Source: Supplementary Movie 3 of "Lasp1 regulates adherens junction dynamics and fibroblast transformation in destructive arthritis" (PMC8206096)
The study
The authors work with fibroblast-like synoviocytes (FLS), cells of the joint lining, from patients with rheumatoid arthritis and from mouse models. One model is the hTNFtg mouse, which overexpresses human TNF and develops destructive arthritis. They compare hTNFtg FLS that have Lasp1 with hTNFtg FLS lacking it, to test what Lasp1 does in cell contacts, migration and tissue formation.

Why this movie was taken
It shows the hTNFtg FLS with Lasp1 present; a companion movie shows hTNFtg/Lasp1-/- FLS. Cultured cells on glass-bottom dishes were transduced with lentiviral Life-Act-GFP, which labels F-actin. Single greyscale panel: brighter means more F-actin signal. Live confocal fluorescence imaging at 37 °C. The paper states one hour of imaging with one image every 2 min, but the file has 222 frames, more than that would give, so the real time per frame is uncertain. No clock, label or scale bar is visible in the first and last frames.

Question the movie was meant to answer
How do the F-actin cytoskeleton and the contacts between neighbouring cells behave over time in these arthritic FLS?

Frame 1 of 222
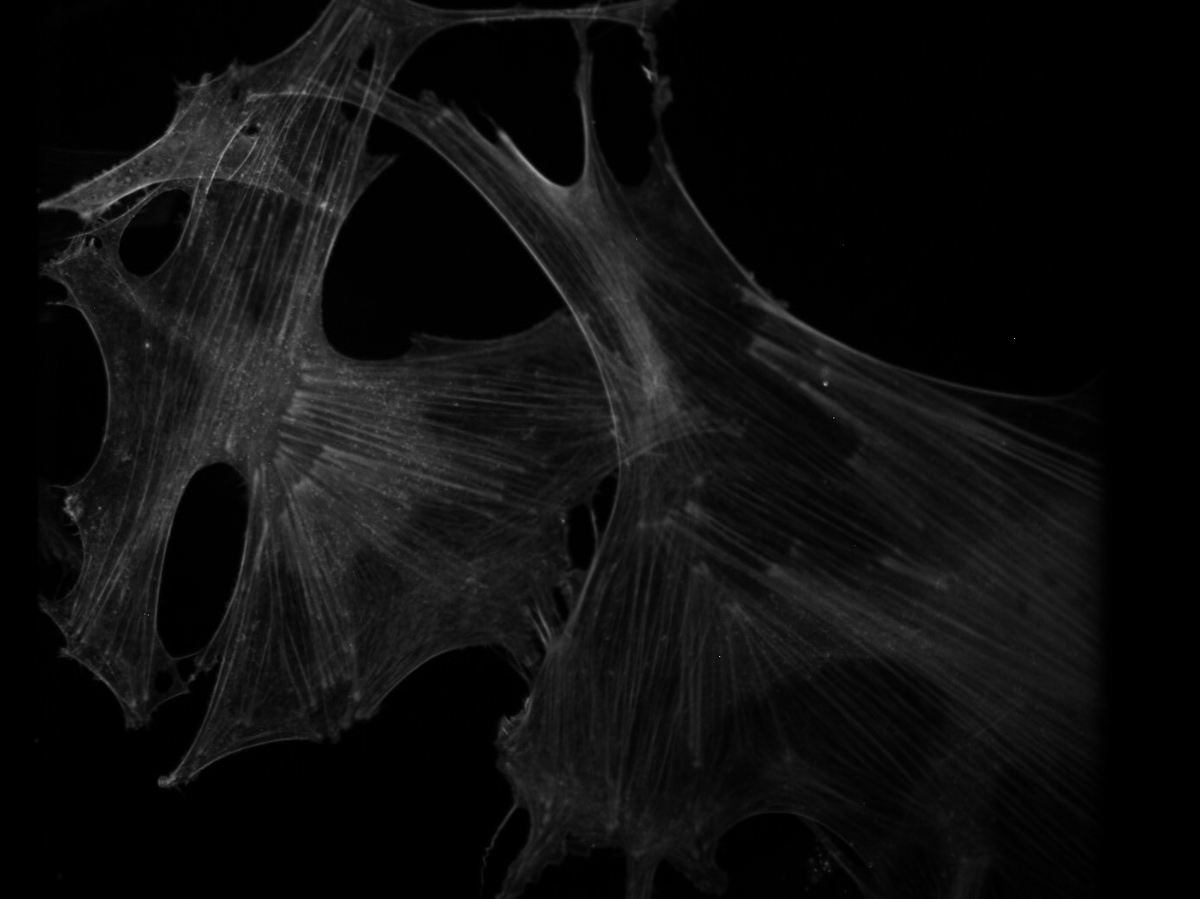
These synoviocytes are held in tension, pulling on the glass and probably on each other. In the joint lining, FLS form a tissue by linking to neighbours, largely through cadherin-11 as known from other work, with actin bundles behind the junctions. Myosin II contracts those bundles, while actin polymerisation extends new protrusions. Lasp1 binds actin and, in other cells, is found at focal adhesions and protruding edges. The experiment asks how actin and contacts behave in TNF-driven FLS that still have Lasp1, for comparison with cells lacking it.

Life-Act-GFP shows well-spread cells packed with long, parallel stress fibres, many fanning toward the periphery, where they presumably end in adhesions. Actin-lined edges bow inward between pointed anchor sites, as expected when contractile tension pulls on an edge fixed at a few points. The left cell sends its fibres toward the curved actin-rich border of its right-hand neighbour, where the two meet or overlap. Farther down, that contact is incomplete: thin actin strands cross small gaps, and short bundles form a comb between the cells. These could be young junctions zipping up or old ones being pulled apart; one frame cannot tell, and neither cadherin nor Lasp1 is labelled.

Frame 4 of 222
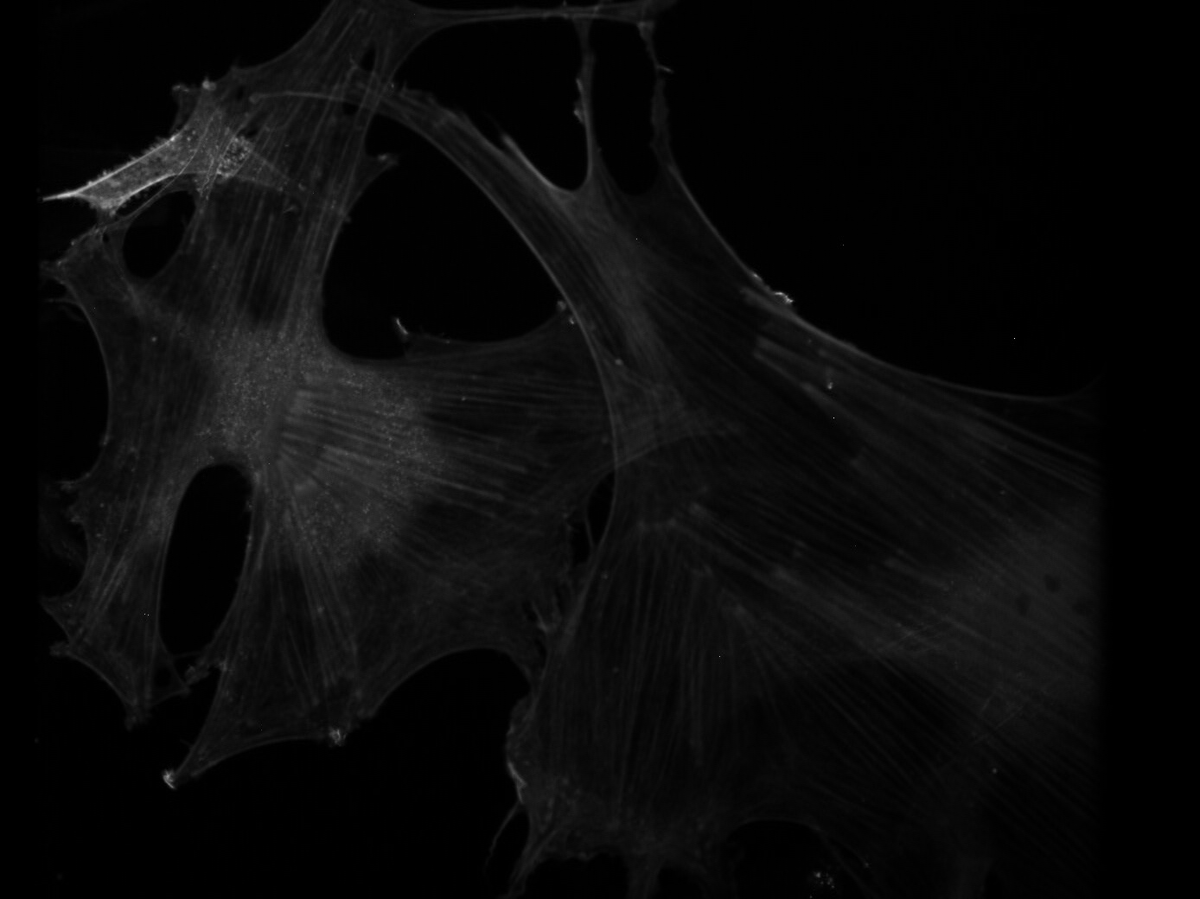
The synoviocytes are running two actin systems at different speeds: small protrusions at the edges turn over from frame to frame, while the tension-bearing framework stays put. Brief, Life-Act-rich ruffles or spikes flare on the thin strands, then along the right-hand cell's free edge and the border of the central gap. These are probably bursts of branched, Arp2/3-driven polymerisation that probe but, lacking stable adhesion, fold back. The concave arcs barely move, so contraction and anchorage remain nearly balanced.

Stress fibres fade in every cell as perinuclear puncta emerge, so the focal plane has probably risen off the glass; this is not evidence of disassembly. The small cell overlapping its larger neighbour at the upper left shows the same effect: its thick rear brightens and its thin curved margin fades across that neighbour, which need not mean that it is retracting.

The higher plane also shows the left cell's perinuclear puncta spreading as one cloud across the serrated row of bundle ends where it adjoins the larger neighbour. The two therefore overlap widely there, or are a single cell with adhesions beneath its centre. The comb-like contact has neither sealed nor parted.

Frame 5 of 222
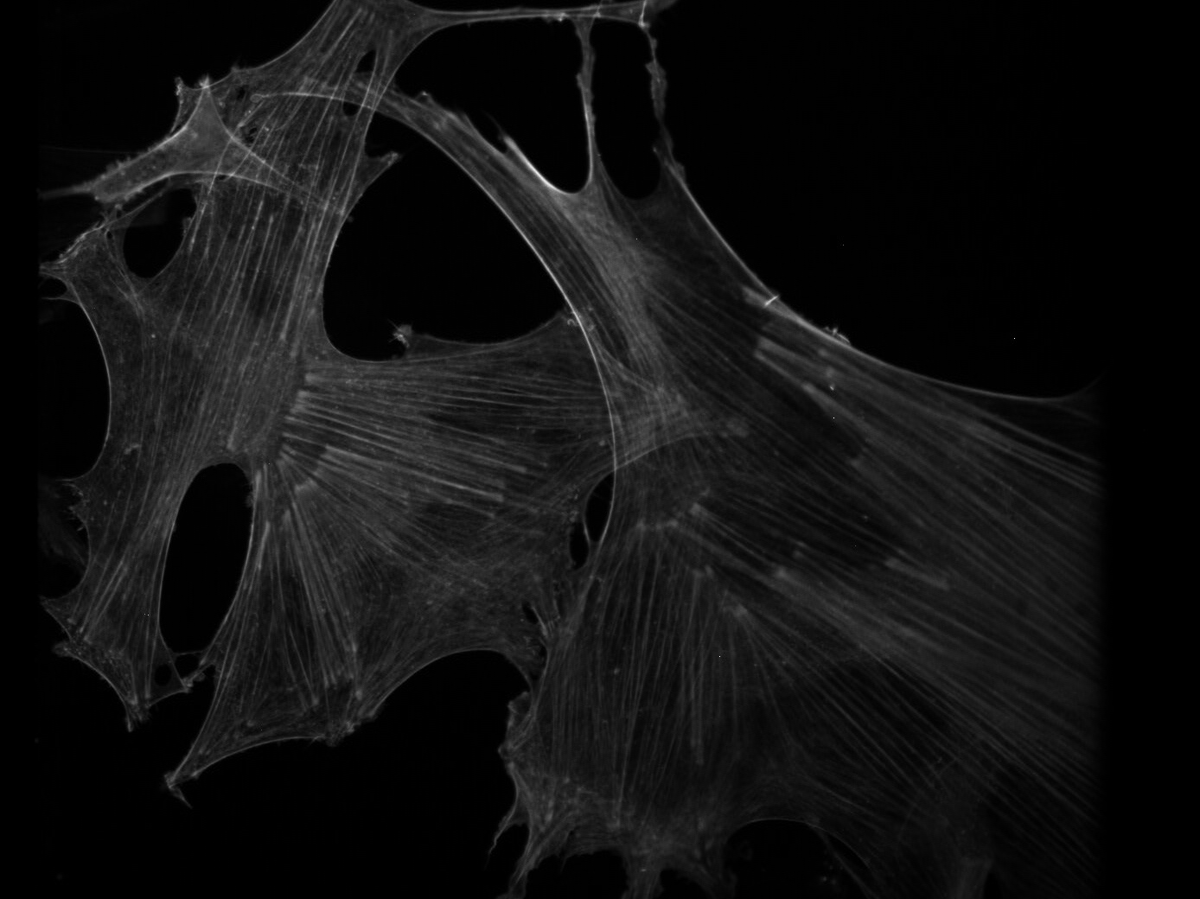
The synoviocytes have kept their load-bearing actin intact. The Life-Act-labelled stress fibres return sharply along their earlier paths, while the perinuclear puncta recede. Recovery in one step across every cell is best explained by focus returning to the basal cortex, not by new bundles assembling, so the brighter concave arcs do not show rising tension either.

The small upper-left cell again shows its thin curved margin reaching across its neighbour, with a broad, dimmer body, so it has kept its spread form.

Real remodelling seems confined to the edges. On the central gap's lower border, a single hooked projection is now a small spiky tuft, and the ruffles on the right-hand cell's free edge have changed shape and position. Local actin polymerisation probably drives both, though focus contributes to their appearance. The arcs, and the strands and bundles at the incomplete contact, hold their places, so adhesion still balances contraction.

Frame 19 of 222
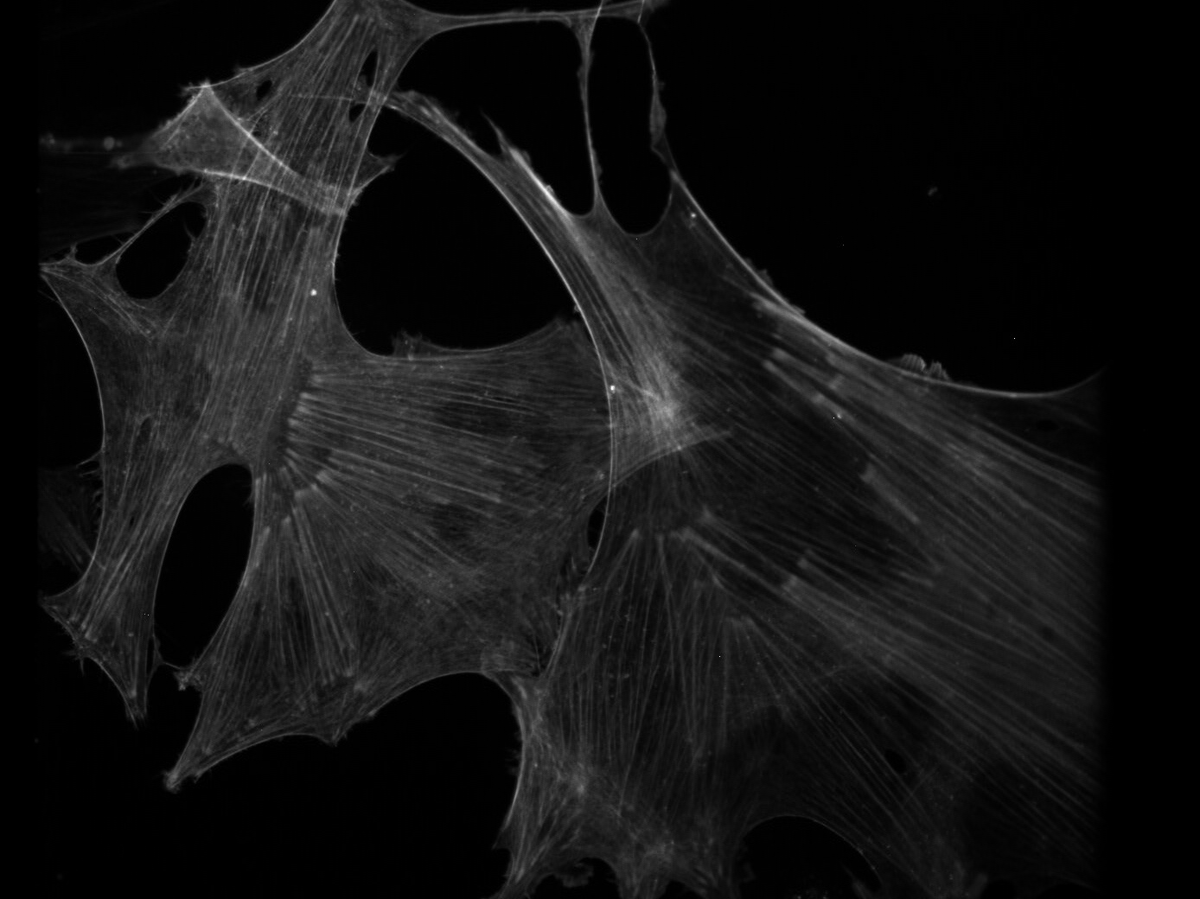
The synoviocytes are now rearranging as a linked sheet. The small upper-left cell is crawling over its larger neighbour: its rear tail pulls in over the first half of the interval, while its front broadens and advances to the neighbour's free edge beside the central gap. Front extension with rear withdrawal is migration, probably driven by actin polymerisation ahead and myosin contraction with adhesion release behind.

The incomplete contact is closing. Its largest gap narrows to a slit, the comb below becomes less open, and the two cells' lower margins now meet in a smoother border. This favours zipping over tearing, probably through cadherin adhesion, though simple overlap could look similar.

The right-hand cell is gathering its upper arm inward. Life-Act-GFP signal builds progressively where the arm's bundles converge near the contact, the margins between its thin strands recede, and the arm's tip fades over its neighbour. Contraction could explain all three; thickening may add to the brightness. The main fans of stress fibres persist.

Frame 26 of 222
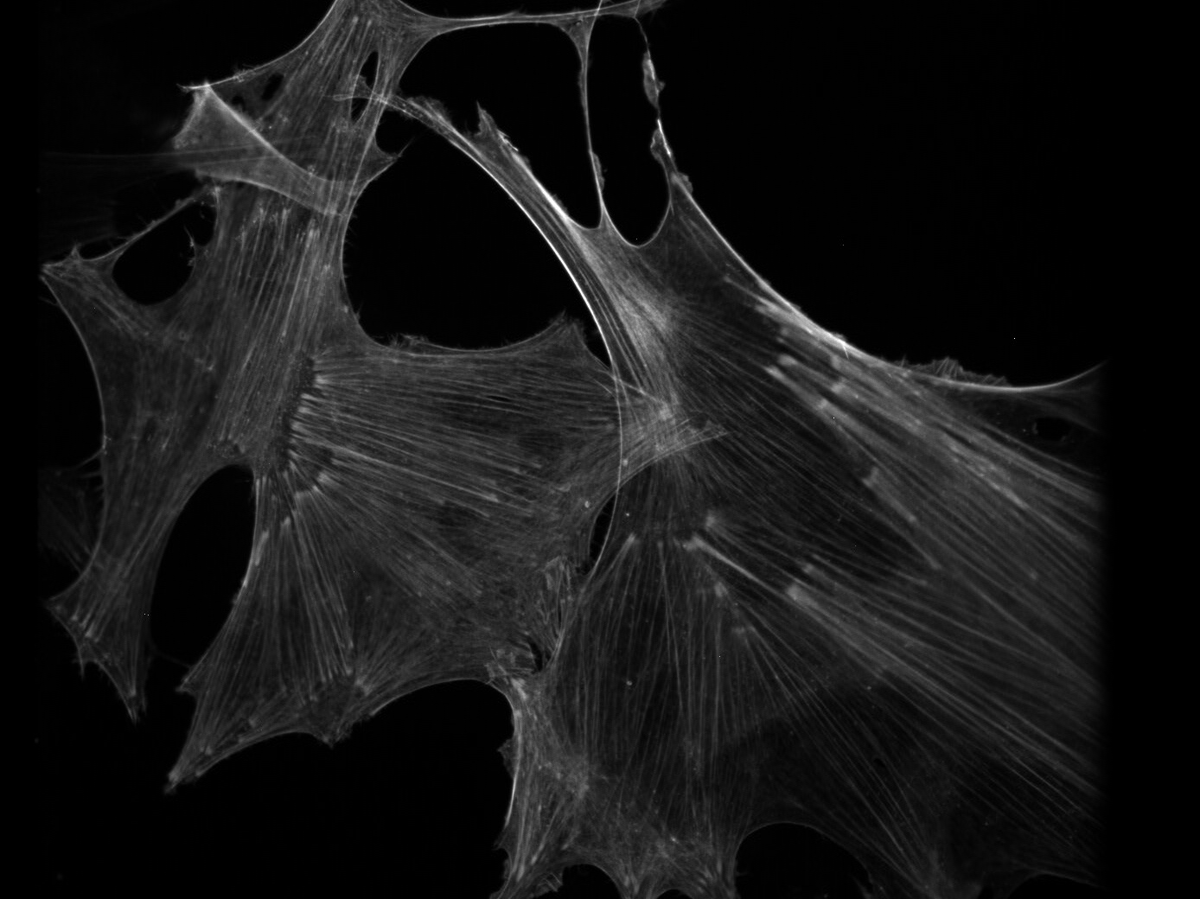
The right-hand synoviocyte is pulling inward faster than the contact can seal. Its actin-lined border beside the central gap steadily shifts away from the left cell, and the margin between its two strands recedes, probably through myosin contraction. This uncovers the left cell's spiky corner and opens a wedge beside it. The slit below widens again and the comb keeps its openings, so my zipping interpretation looks premature: this contact is still being remodelled.

The left cell nevertheless keeps a fibre-filled tongue overlapping its neighbour, with a small ruffle at its tip. That overlap probably accounts for some of the Life-Act-GFP signal I attributed to converging arm bundles. Stress fibres sharpen in all the cells, so focus may contribute to the brighter border.

The small upper-left cell draws in its rear, but its front hardly advances. Along the right-hand cell's free edge, actin flares come and go on a margin that is itself starting to shift outward. The cell is therefore drawing in at the contact while beginning to spread on its open side.

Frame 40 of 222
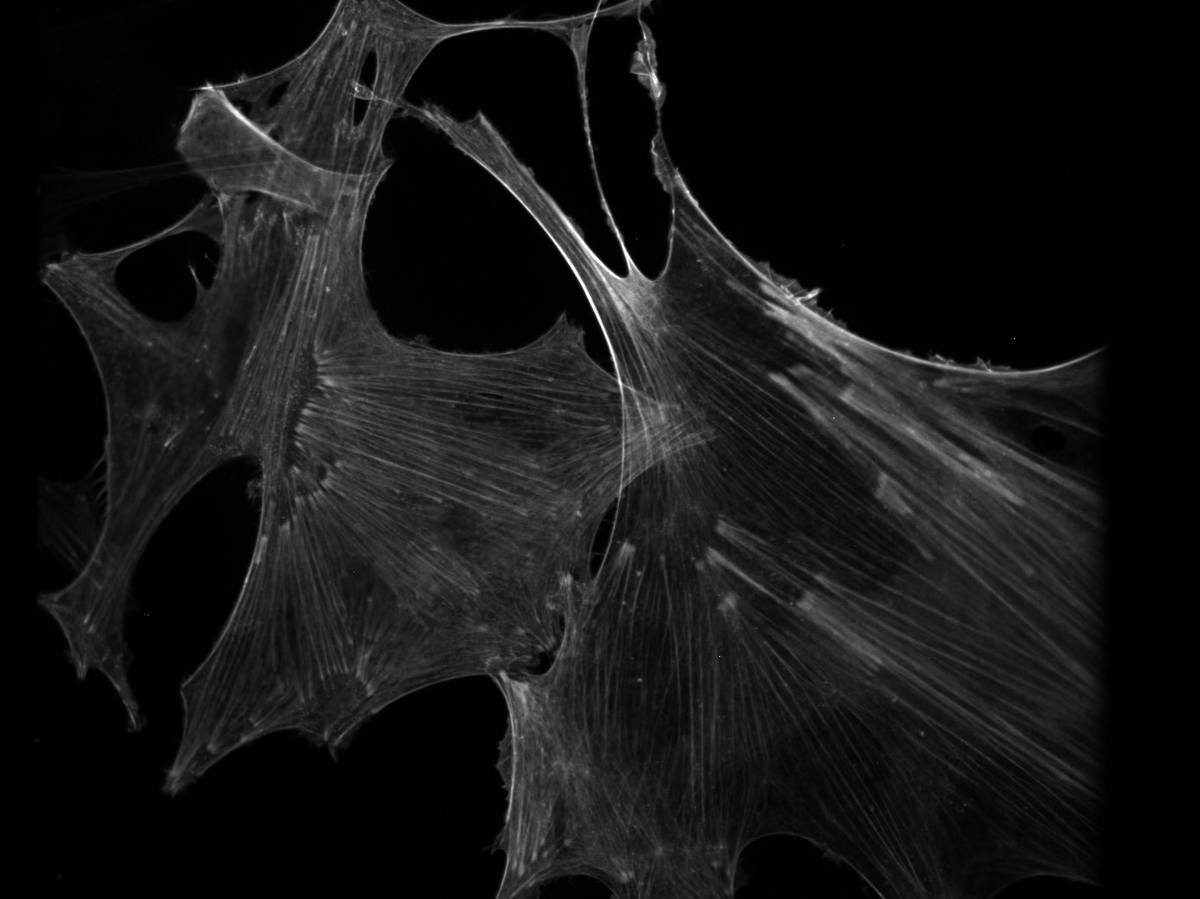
The right-hand synoviocyte is still contracting, but unevenly. The saddle between its two strands sinks steadily into the cell, drawing the strands out longer, while its border along the central gap, which was pulling away before, now nearly holds. Several blunt stress-fibre ends near the contact slide a little deeper into the cell, as expected if myosin shortens the bundles against yielding anchors. Its free edge does the opposite: ruffles keep flaring and the arc beneath them creeps steadily outward.

At the contact, the Life-Act-rich comb thins to a few hooked remnants and a cleaner concave edge, and a notch opens at its lower end. Those links were therefore probably weak or transient. The slit stays open, and the left cell's overlapping tongue persists but draws back slightly at its tip, so the cells remain joined without sealing.

The small upper-left cell turns rather than travels: its rear tapers in and the lower corner of its front slips back, while its upper margin sweeps out to the neighbour's spiky corner at the central gap. Beneath it, the larger neighbour advances slightly into the gap.

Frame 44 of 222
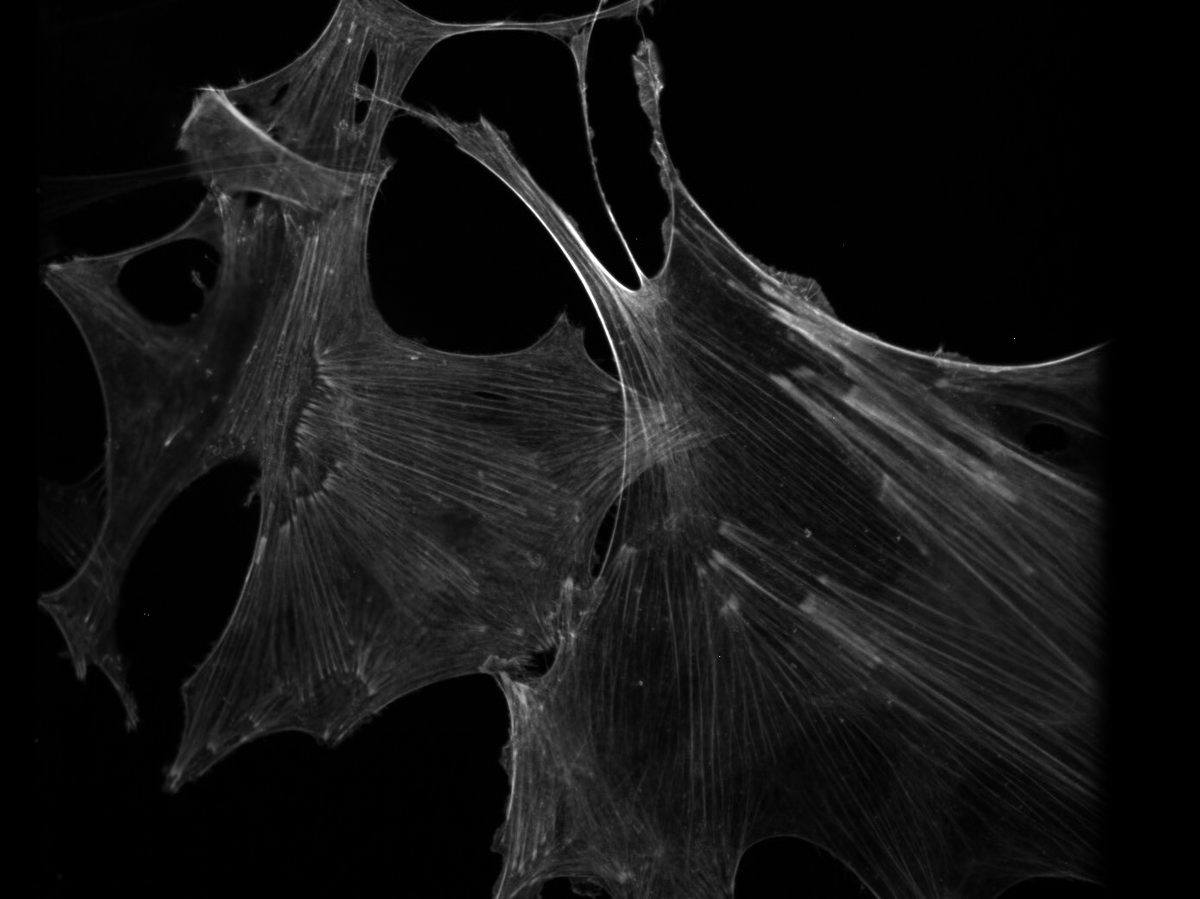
The right-hand synoviocyte shows protrusion and contraction side by side. At its free edge, a patch of membrane fans out, folds back into a spiky crest, then spreads again as a broader sheet at almost the same spot, while the stiff Life-Act-rich arc beneath edges outward only slightly. Probably Arp2/3-driven polymerisation repeatedly pushes out a thin veil that fails to form lasting adhesions. The arc's slow outward creep continues even where no veil forms, so the two movements seem to be separate processes. A similar veil grows along the thick outer strand.

At the saddle, the notch between the arm and the thinner strand deepens, and that strand's root slides toward the outer strand, narrowing the space between them. Myosin tension is probably sweeping the margin inward around anchored ends.

At the contact, the slit persists, but fine actin again fills part of the comb region and the lower notch narrows. The cleaner edge I described was therefore not stable: links here seem to be remade as well as lost, though overlapping ruffles could look alike. The left cell's tongue and the main stress fibres hold.

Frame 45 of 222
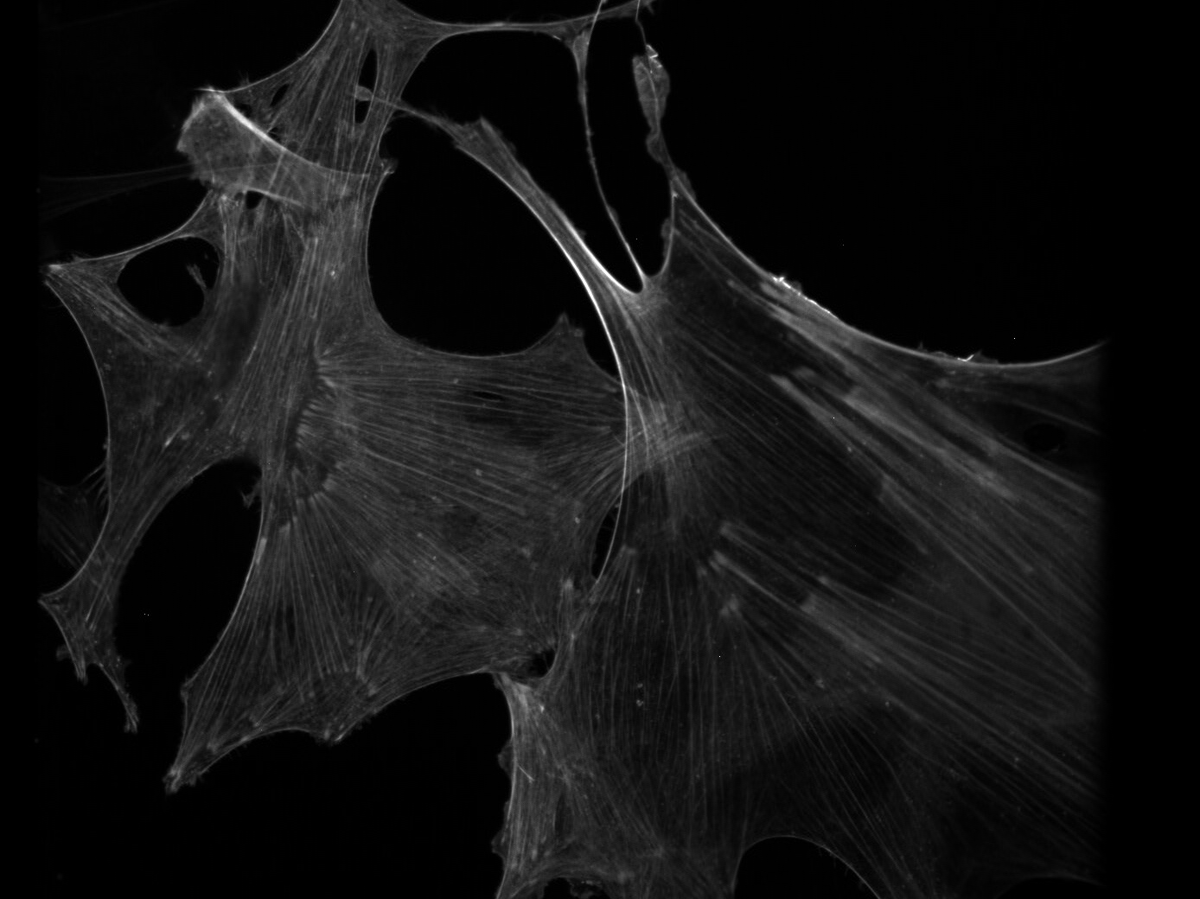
The right-hand synoviocyte has lost its newest protrusion. In a single frame, the broad veil on its free edge collapses back onto the stiff arc, leaving a thin, jagged, intensely Life-Act-positive crest. A smaller ruffle farther along the same edge also condenses into a bright hooked fold. This repeats the earlier spread-and-fold cycle, supporting the idea that the veil does not adhere firmly enough to be kept. Retrograde actin flow, perhaps helped by myosin, probably lifts and folds the unanchored sheet, stacking its actin so that it shines brighter without needing new filaments.

The arc itself stays put, so the collapse is confined to the thin veil and does not pull in the contractile edge. Stress fibres soften in the same positions, as do the small upper-left cell's front and the comb-like contact. A slight focus rise explains this better than disassembly and may add to the crest's brightness. The slit remains open, and the left cell's tongue still overlaps its neighbour.

